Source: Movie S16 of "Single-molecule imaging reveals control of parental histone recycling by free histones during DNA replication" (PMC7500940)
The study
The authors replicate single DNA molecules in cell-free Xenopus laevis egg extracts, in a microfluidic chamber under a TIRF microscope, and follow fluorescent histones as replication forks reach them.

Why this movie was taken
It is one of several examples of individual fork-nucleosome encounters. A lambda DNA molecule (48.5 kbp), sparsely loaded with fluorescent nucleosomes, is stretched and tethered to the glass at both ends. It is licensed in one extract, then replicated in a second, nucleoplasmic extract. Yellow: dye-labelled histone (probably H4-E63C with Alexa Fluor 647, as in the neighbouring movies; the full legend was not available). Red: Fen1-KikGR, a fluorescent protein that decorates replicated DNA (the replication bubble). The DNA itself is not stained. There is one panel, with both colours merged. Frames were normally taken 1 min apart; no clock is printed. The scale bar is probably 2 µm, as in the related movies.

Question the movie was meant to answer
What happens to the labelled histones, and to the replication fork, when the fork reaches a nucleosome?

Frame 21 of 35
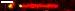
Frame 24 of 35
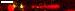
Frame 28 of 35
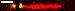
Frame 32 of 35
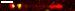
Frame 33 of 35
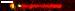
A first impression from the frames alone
Delayed, one-sided arrest: the fork moves histone freely, then stops at a nearly constant spacing from the next histone. Frames: the first histone advances by about 3 µm between frames 6 and 21, although the frame 20 step includes a shift of the DNA itself. It then has no net displacement from frame 21 to 35. The spacing to the distal focus falls from about 5 µm to about 1.1 µm by frame 24, then stays there for 11 frames. Over frames 21-35 the sister fork still gains nearly 1 µm, so the arrest is stronger on the histone side. Established: CMG can meet unlabelled extract nucleosomes ahead. Inference: an octamer pushed along the DNA may collect others until they jam, giving delayed stalling rather than stalling on first contact. Facing a second replisome or torsional stress are alternatives. The notes report both forks slowing but do not treat the constant spacing as a limit.

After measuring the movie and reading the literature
Copying machinery pushes a histone, then halts
On one DNA molecule a copying fork pushes a labelled histone about 3 µm and then nearly stops about 1 µm short of the next labelled histone; the authors already present this movie as sliding followed by stalling, and what stops the fork is untested.

A replication fork carries a labelled histone leftward and then nearly halts. On this one molecule the histone advances 2.99 µm between frames 6 and 21, and its distance to the next labelled histone falls from 4.91 µm to about 1.1 µm and stays there. Continued closure at 139 nm per frame would have brought them together by about frame 33.

The cause is untested. No DNA label, topoisomerase or dark-histone readout exists in these files. The one relevant published test gives the jam idea no support: slide-then-stall was 18 of 94 sliding events in normal extract and 19 of 99 after histone depletion (Fig. S7). It is a weak test, since licensing preceded depletion.

The description also needs correcting. At frames 19-20 both histones jump left while the far bubble edge barely moves, and at frame 24 they spring back unequally, so the frame-21 stop and about 0.3 µm of the spacing change include DNA motion. The spacing is flat only from about frame 28, and a smooth curve fits as well as a break. The sister fork slows too, and earlier, near frame 16; late on it is faster than the gap closure, 60 against 21 nm per frame. The arrest is asymmetric, not one-sided. A red marker focus beside the distal histone from frame 18 may be a second bubble or an aggregate.

Other movies are split. Of two forks that approached a labelled focus closely, S14's nearly parks 1.3-1.5 µm away, much as here (1.5 µm, measured from the bubble edge), and S10's closes until the foci merge. S14 goes against calling the spacing unique, but that fork had already left its histone behind, so a labelled load is not required. S17 slides and parks with no resolved labelled focus ahead, and S12's left fork parks with none detected. I favour an obstacle or constraint near the end of the tethered DNA, in line with the authors' remark that persistent stalls typically involve end-located nucleosomes. Tether positions are not visible, so this is inference.

The source paper names the movie sliding followed by stalling, plots both tracks and counts such events. The nearest mechanism is in PMC8961423, where RNA polymerase pushing several nucleosomes stalls more often. What is left as new is one measured spacing with several possible causes. Useful tests: many slide events, fixed DNA marks, visible dark histones and depletion before licensing.

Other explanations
(a) Jam of collected octamers, the reader's proposal: about 10%. For: delayed slowing; 55-65 dark nucleosomes per molecule by the authors' estimate; T7 polymerase and pushed MCMs stall more with more nucleosomes. Against: the paper's histone-depletion data. Slide-then-stall is 20.5% of 73 in extract, 17.7% of 79 depleted, 11.1% of 72 with histones restored (H4); 14.3% of 21, 25.0% of 20, 20.0% of 30 (H3) (Fig. S7). Pooled, 18/94 against 19/99, p = 1.0, counts rounded from percentages. This test is weak: licensing was done as usual, before the depleted mix, so dark nucleosomes may remain. Also S10 merges, and about 4.5 kbp (70% stretch, inference) is long for a few stacked octamers.
(b) A standoff from the next nucleosome or its surroundings without collected load: about 10%. For: S14. Against: S10.
(c) Converging replisome or second bubble at the red focus: about 15%. For: timing and recurrence. Against: it does not grow into a tract and often dims; could be an aggregate.
(d) Torsional stress: about 5%; established as a general mechanism, untested here.
(e) Mainly mechanical appearance: about 5%. For: f19-24 jumps. Against: the gap stays flat from f28, and common shifts do not affect it.

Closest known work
PMC7500940 (source; opened): the same event, named, plotted and counted; it does not measure the spacing or propose a jam.
PMC8961423 (opened): T7 RNA polymerase pushes nucleosomes and MCM double hexamers; stalling rises with several nucleosomes. Same idea as the jam; different motor, purified system, no fork.
PMC5192510 (opened): review of topological stress at converging forks and stable protein complexes; a rival mechanism.
PMC5222724 (not opened; abstract): yeast replisome needs FACT on chromatin; bulk.
Left as new: only the measured spacing on one molecule. No replisome jam paper appeared in checks.

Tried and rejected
My first version said no other movie had a similar stopping gap and that S14 halted without a labelled neighbour; that was wrong for S14's left fork and is corrected. Sharp arrest at f21, and a constant gap from f24: rejected. Universal standoff: rejected by S10. Intensity build-up on the moving focus: uninformative (display saturated, extra histones dark). Automated edges are poor in S15, S17, f32 of S16 and early frames. Duplicated frames: none, all consecutive frames differ.

